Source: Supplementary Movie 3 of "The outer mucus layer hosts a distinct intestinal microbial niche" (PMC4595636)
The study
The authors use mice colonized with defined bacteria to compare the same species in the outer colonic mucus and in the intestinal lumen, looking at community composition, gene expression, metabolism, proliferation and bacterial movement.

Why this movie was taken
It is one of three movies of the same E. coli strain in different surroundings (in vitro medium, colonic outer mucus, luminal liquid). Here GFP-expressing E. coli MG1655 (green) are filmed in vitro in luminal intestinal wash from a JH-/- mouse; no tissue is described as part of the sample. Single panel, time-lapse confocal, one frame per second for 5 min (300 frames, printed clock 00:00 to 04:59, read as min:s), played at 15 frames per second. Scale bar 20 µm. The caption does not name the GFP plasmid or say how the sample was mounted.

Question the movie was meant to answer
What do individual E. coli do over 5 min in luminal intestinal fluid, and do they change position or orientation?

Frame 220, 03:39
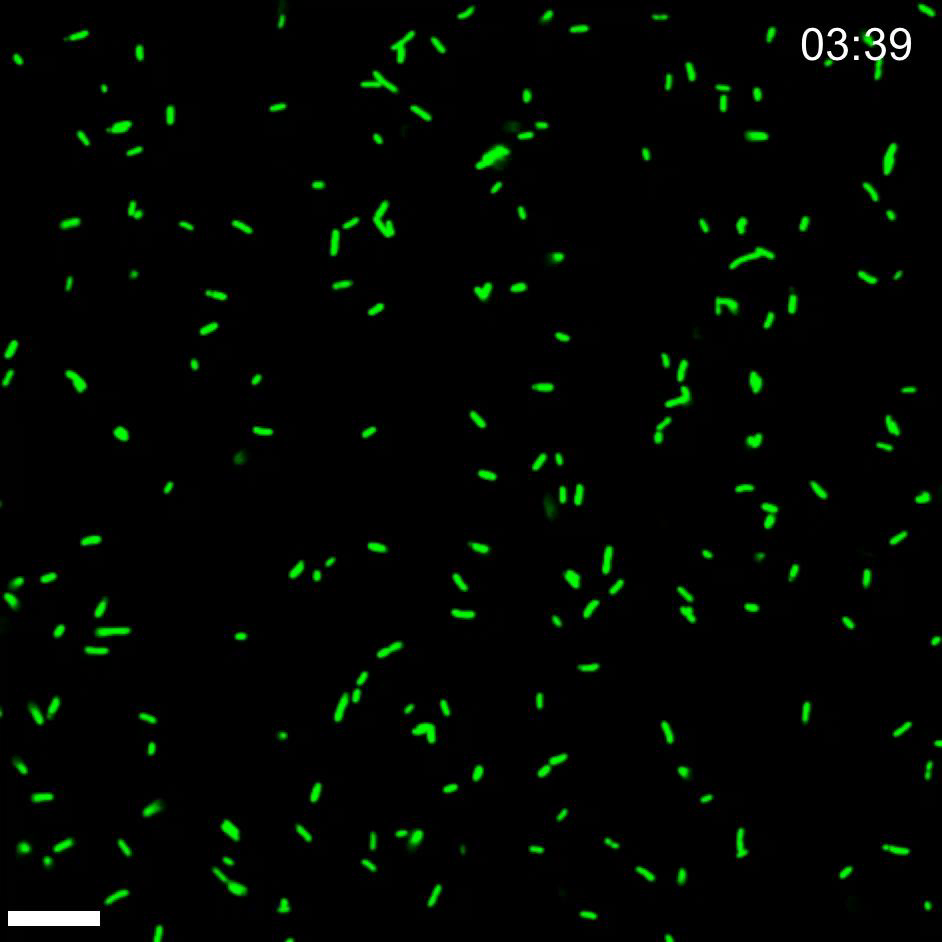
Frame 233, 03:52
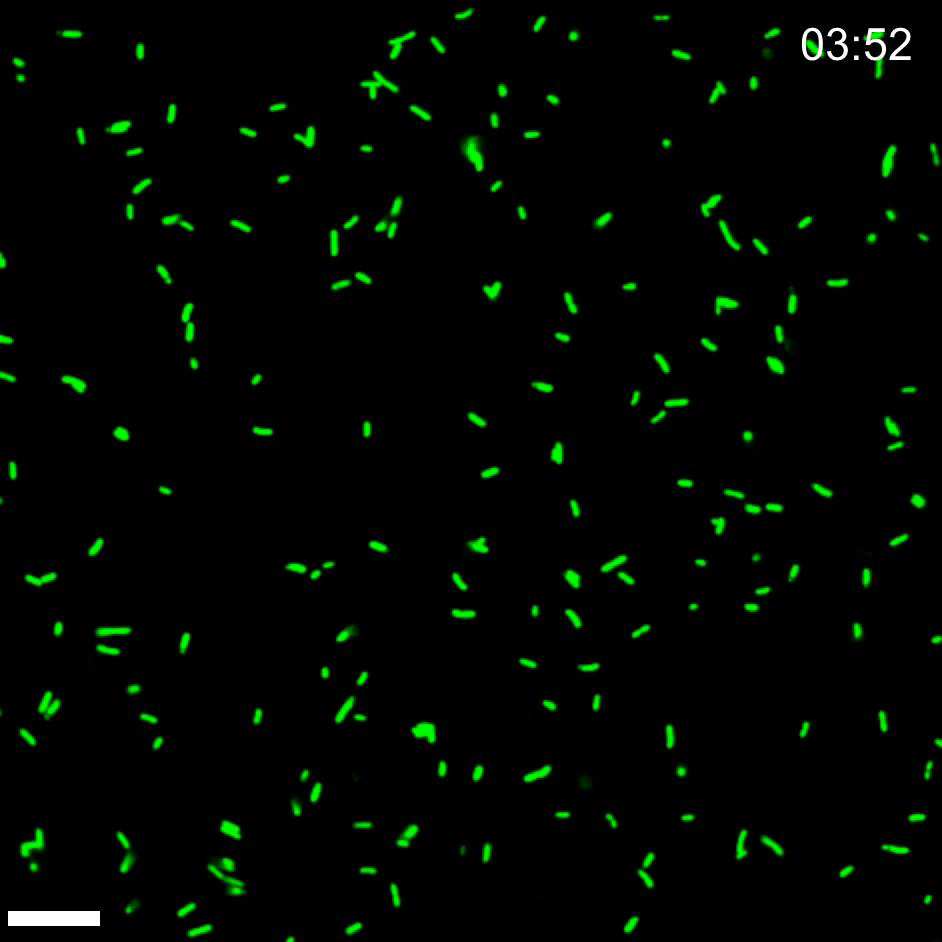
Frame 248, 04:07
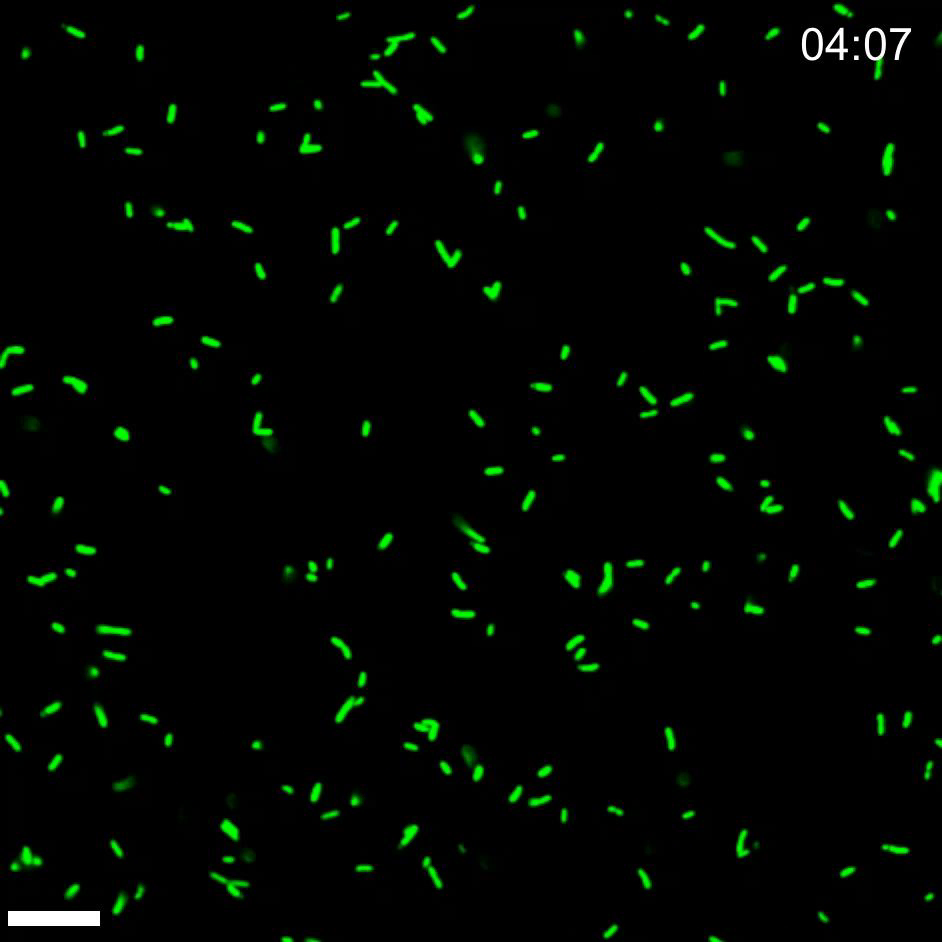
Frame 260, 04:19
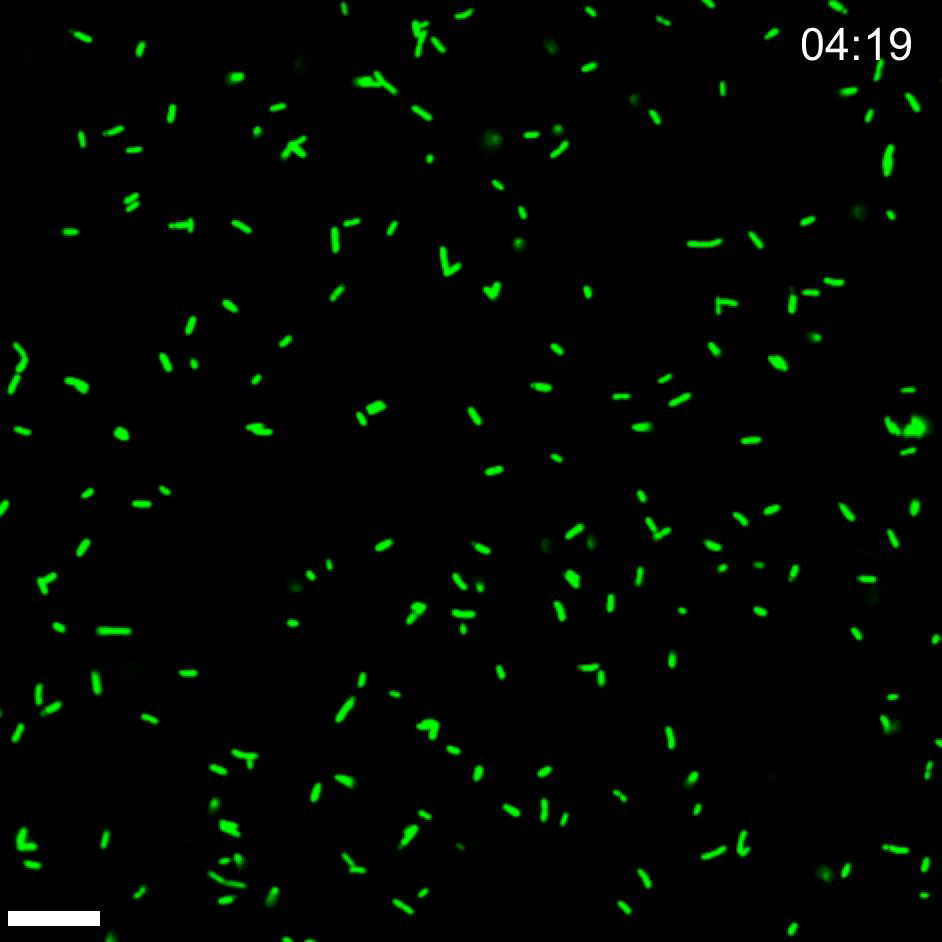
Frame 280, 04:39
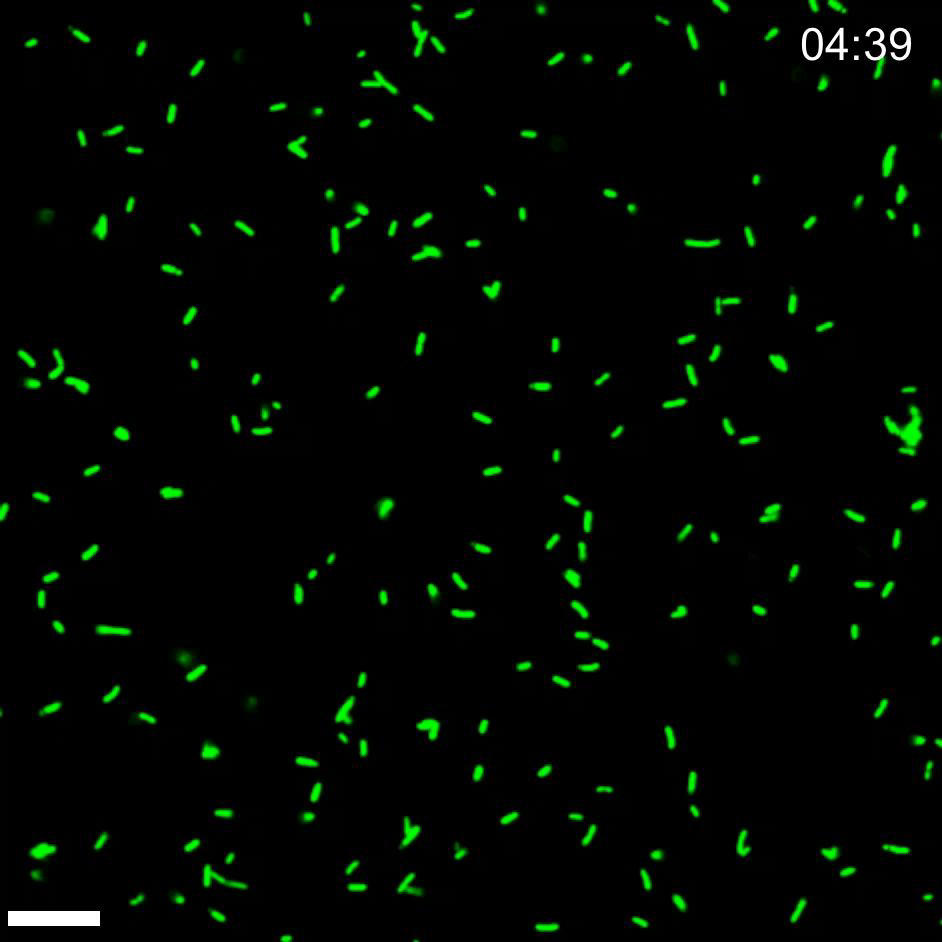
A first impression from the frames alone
A cell standing on one pole for about 43 s tips over and lies flat on the same spot. In the close-ups a small round cell sits at one place in every sampled view from 03:33 to 04:16. It looks slightly elongated or dim at 04:07 and 04:16. At 04:19 a horizontal rod of about 4 µm lies on that spot, and it keeps the same place and angle to 04:59. The simplest reading is one rod held by its pole, end-on to the viewer, that then lays its side down. Other work describes such a change from loose polar to firmer lengthwise attachment as an early step of surface colonization. Here it would be caught in luminal fluid, and the notes do not mention it. That it is one and the same cell is inference.

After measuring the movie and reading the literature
Gut bacterium lands on one end, then lies down
In fluid washed from a mouse gut, one glowing E. coli settled end-first, wobbled there for about 47 seconds, tipped over in about four seconds and then lay almost still; 7 of 27 cells seen end-on in this one movie clearly went from end-on to lying flat, while about half moved on or left.

What cannot be tested comes first: there is no z-stack, no mutant and no matched surface view without gut wash, and neither other movie shows the event (0 of 2). Upright posture, firmness of binding and cause are therefore inferred or open.

The first reader saw a round cell replaced by a rod and guessed that one bacterium fell over. For this cell the guess holds. The spot is empty, then a dim blur appears at frames 208-209 and sharpens into a round spot for frames 210-256. The spot wanders about 2 µm with a faint tail on different sides, as expected of a rod held near one end and leaning about. Over frames 256-260 the outline lengthens from 2.8 to 5.1 µm while one end stays put and no other cell is near. The median step then falls from 0.22 to 0.04 µm/s. Field drift is too small to matter.

It is not a lone event, but it is not the rule either. Of about 27 cells seen end-on, 7 clearly lay down, 2 did so less clearly, 1 went back and forth, 14 moved on or left focus, 2 were unclear and 1 was cut off. All seven have a lower median step when flat, but position spread rose in one. Two keep swivelling, by 47 and 131 degrees. In three of the seven another cell was close around the tip. The bias toward lying down is 12 to 0 in one automatic setting and only 24 to 10 in the loosest. So loose-to-firmer fits this cell, judged by movement alone, and is not shown as a general step. One cell that I first counted as leaving probably came back and lay down.

The paper calls cells in luminal fluid swimming and plots speed only for PBS and mucus; Supplementary Fig. 3 and Fig. 5 do not show this sample. Many track fragments here are stationary, so the movie partly shows cells settling, probably on the chamber wall.

The biology is known: E. coli contacting pole-first and settling after spinning, with flagella implicated by mutants (PMC4944170), and tethered Pseudomonas attaching lengthwise or leaving (PMC6855561). What remains new is an instance in mouse luminal wash with one timed dwell and fall. The observation is solid, the wider reading only partly supported, and the interest modest.

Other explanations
1. Round cell leaves, another rod lands on the spot: about 3%. Against: frames 256-260 lengthen continuously about a persistent end with no other cell near.

2. Coccoid cell or debris: about 1%. True static specks exist (x 687, y 611; SD 0.01-0.03 µm), but this spot wanders, grows a changing tail and becomes a 4 µm rod.

3. Focus or stage drift: below 1%. Drift 0.6 px or less; neighbours stay sharp.

4. Push by a neighbour: about 2% for this cell, since none is near in frames 250-271 and a touch at 219-221 did not tip it. NOT excluded for 114, 438 and 604, where a cell was close around the tip.

5. Passive fall (Brownian motion, gravity, side-wall adhesion) against flagellum-driven: cannot be separated at one frame per second without mutants.

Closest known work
Nearest: PMC4944170 (opened), How Escherichia coli lands, 2016. Same: live fluorescent E. coli; it states that the vast majority contacted the surface with one pole first and then settled after spinning several rounds, and links this to flagella through fliC and motB mutants. It estimates body tilt from projected length. Differs: that statement is for the top of 5 µm wide PDMS lines, with no gut fluid. Left as new: an instance in mouse luminal wash and one timed dwell (about 47 s) and fall (about 4 s).

PMC6855561 (opened). Tethered, spinning Pseudomonas aeruginosa stop and attach along the long axis, or detach; antibody-coated slide, 5-15 min.

PMC8755817 (opened). E. coli landing and adhesion by strain; passages read do not treat pole-to-side change.

PMC6581867 (abstract only). Caulobacter pili reorient cells upright, the opposite direction.

PMC7838935 (abstract only). Model of adhesion of capsule-shaped bacteria approaching vertically or horizontally.

A last search for luminal-fluid attachment gave nothing closer by title and opening.

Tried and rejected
Withdrawn from my first version: that track 449 is a separate upright cell that left, and went from tilted to upright to away. A wider follow-up shows a dim blur staying there in frames 239-247 and a round spot returning at 249 that becomes track 572, so it is probably the same cell lifting and settling again. I also withdrew almost still as a description of all seven, because flat cells 438 and 162 swivel.

Cell swap, debris, drift and a push by a neighbour were tested and rejected for this cell only.

Automatic upright-then-flat hits: 11, 7 kept. Dropped: 285 (speck touched by a passer-by), 564 and 601 (keep moving), 322 (both ways). The census is by eye, with some tracks merged by position (108/141, 463/540, 449/572), so 7 of 27 is not a rate.

Movies 1 and 2 gave no hits, a weak negative. Wall, flagella and adhesins could not be tested.

